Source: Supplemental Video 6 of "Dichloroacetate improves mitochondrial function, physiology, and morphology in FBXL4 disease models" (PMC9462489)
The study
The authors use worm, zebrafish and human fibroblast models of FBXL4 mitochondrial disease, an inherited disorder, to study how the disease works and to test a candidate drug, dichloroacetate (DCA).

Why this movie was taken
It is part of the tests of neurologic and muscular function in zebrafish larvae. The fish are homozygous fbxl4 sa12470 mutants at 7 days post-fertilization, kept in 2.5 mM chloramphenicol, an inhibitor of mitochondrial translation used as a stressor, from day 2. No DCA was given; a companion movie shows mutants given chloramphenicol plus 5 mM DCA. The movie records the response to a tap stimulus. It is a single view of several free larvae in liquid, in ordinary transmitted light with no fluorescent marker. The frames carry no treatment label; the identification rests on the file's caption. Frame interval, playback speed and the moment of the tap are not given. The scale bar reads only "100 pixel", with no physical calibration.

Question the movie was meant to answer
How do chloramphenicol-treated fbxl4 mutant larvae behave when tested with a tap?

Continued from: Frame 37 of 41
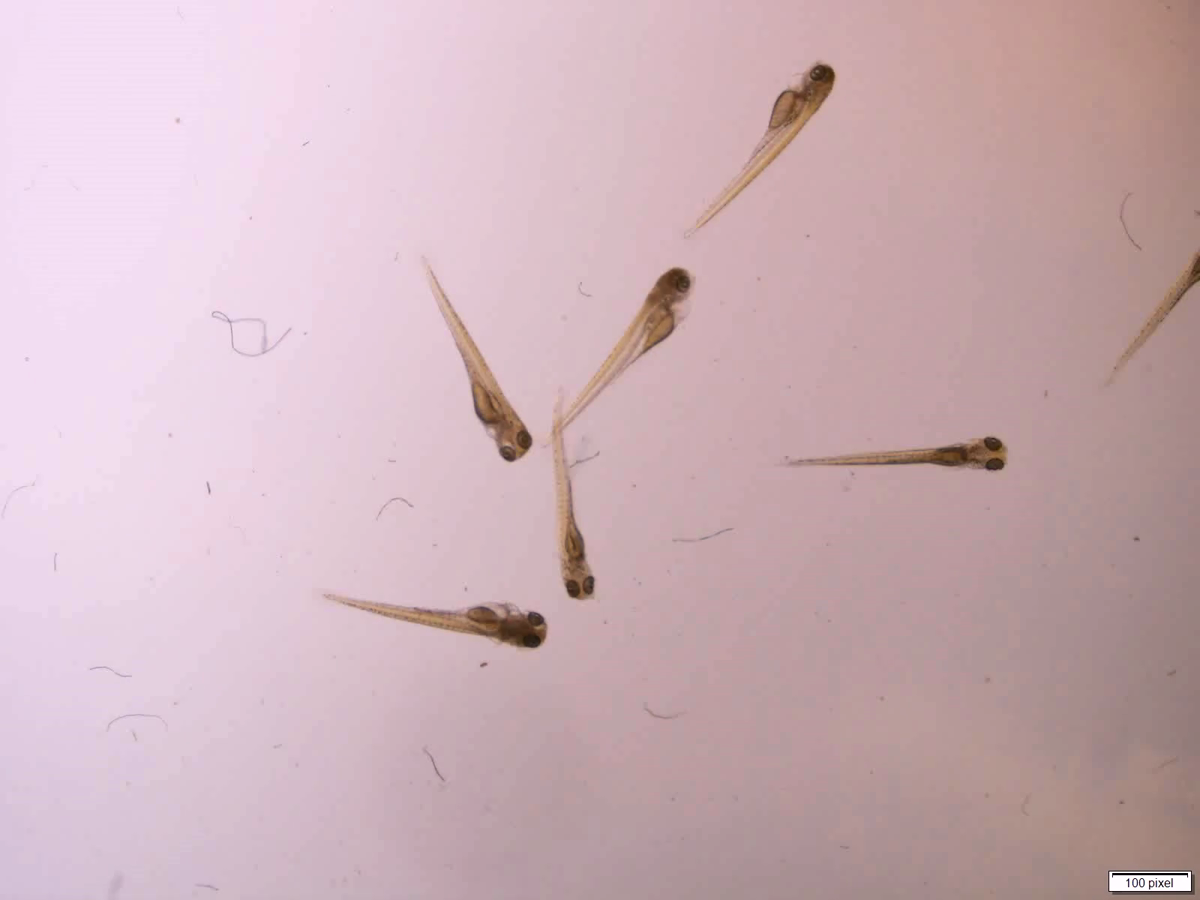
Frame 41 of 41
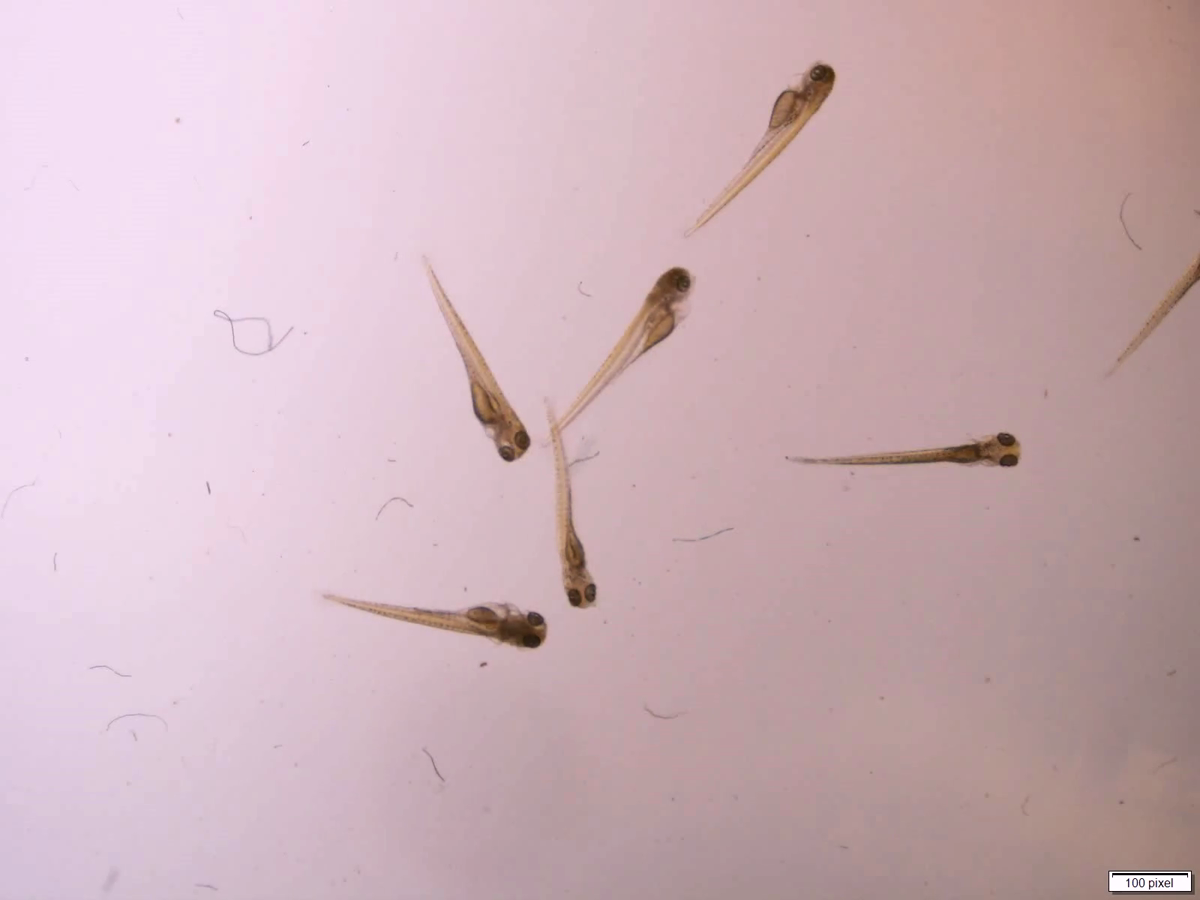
The responders still start isolated, weak movements after the third burst seemed to end. The upright swimmer beside its side-lying neighbour edges head first by only a few percent of its body length, and at about the same time the edge larva's tail curves and straightens. One frame later the distant larva, at rest until then, throws its rear trunk into a strong S-shaped bend. It then straightens, gaining less than a tenth of a body length. That resembles a brief, slow-swim tail beat: spinal circuits contract trunk muscle, but little thrust results. With no tool or dish jolt visible, these staggered movements are probably spontaneous or lingering arousal, though a weaker tap is possible.

The central larva, its neighbour, the far side-lying larva and the lowest one show no bend. The movie thus ends with a split: some stressed mutants keep repeated, responsive swimming, while others never visibly swim. Without untreated controls or ATP measurements, it cannot show whether energy failure causes that silence, nor separate severe weakness from death.

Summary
A tap should excite inner-ear hair cells, then hindbrain neurons including the Mauthner cells, spinal motor neurons and trunk muscle. Each step needs ATP, which FBXL4 loss and chloramphenicol are expected to limit. No interval is given, so times are frame numbers; frames 13, 18, 23, 28, 33 and 38 repeat the one before and do not show pauses.

All larvae rested through frame 12, when a probable tapping tool appeared. By frame 14 some were swimming while others stayed straight. One side-lying larva righted itself and moved forward only at frame 17, probably after contact or water movement from neighbours.

Responders burst again around frames 21–27 and 29–37, as the dish shifted in small steps, so probably after further taps, though no tool was visible. They turned, beat their tails alternately and sometimes rolled onto their sides. The longest single-frame advance that can be followed came at frame 29. The third burst faded by frame 37, leaving weak, staggered movements to frame 41.

Four larvae, three side-lying and the lowest, never visibly swam. The lowest only rolled: from one flank through upright to the other at frames 14–15, then partly toward upright at 24. The head swings of two others were probably pushes.

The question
Partly answered. These stressed mutants respond unevenly. Of the eight larvae in view at frame 15, four swam at some point, repeatedly as far as identities can be followed, and four never visibly did. Frames 12–17 show the split, frames 21–22 and 29–32 show repeated swimming, and frame 41 shows the silent larvae still near their starting places. Sensory-to-muscle function therefore persists in some larvae and is absent or undetectable in others.

The movie cannot give latency, speed or C-bend quality. Tap timing is mostly inferred, and contact may have triggered some movement. Without untreated, wild-type or DCA-treated larvae here, it cannot assign the defect to genotype, drug or energy failure.

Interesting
1. Larvae of one genotype and treatment split into swimmers and near-silent animals. This could reflect a threshold in energy reserve, or some being moribund. The split is clear, but its cause is unknown. Check heartbeat and touch response, then measure ATP, lactate and mtDNA in each larva.

2. Balance and propulsion partly separate: one swimmer travelled belly in profile (frames 22–24), righted, tipped again (29) and recovered (31), while the lowest larva rolled without swimming. In healthy larvae, vestibular signals drive a slight trunk bend near the swim bladder that restores upright posture (PMC10006170), so vestibular, hypaxial-muscle or buoyancy failure could each spoil balance alone. I am moderately sure. In the companion DCA movie some larvae also rest on their sides before swimming off, so side-lying does not predict silence. High-speed side-view filming, vestibulo-ocular tests and swim-bladder scoring would help.

3. Large amber belly masses, probably retained yolk, show in the silent larvae, with no clearly inflated swim bladder. Delayed yolk use or poor inflation could contribute to tilt. Confidence is low: a swimmer on its side also shows a belly mass (frame 29), as do side-lying larvae in the DCA movie, and upright swimmers hide theirs. Lipid staining and matched side views of both groups would test it.

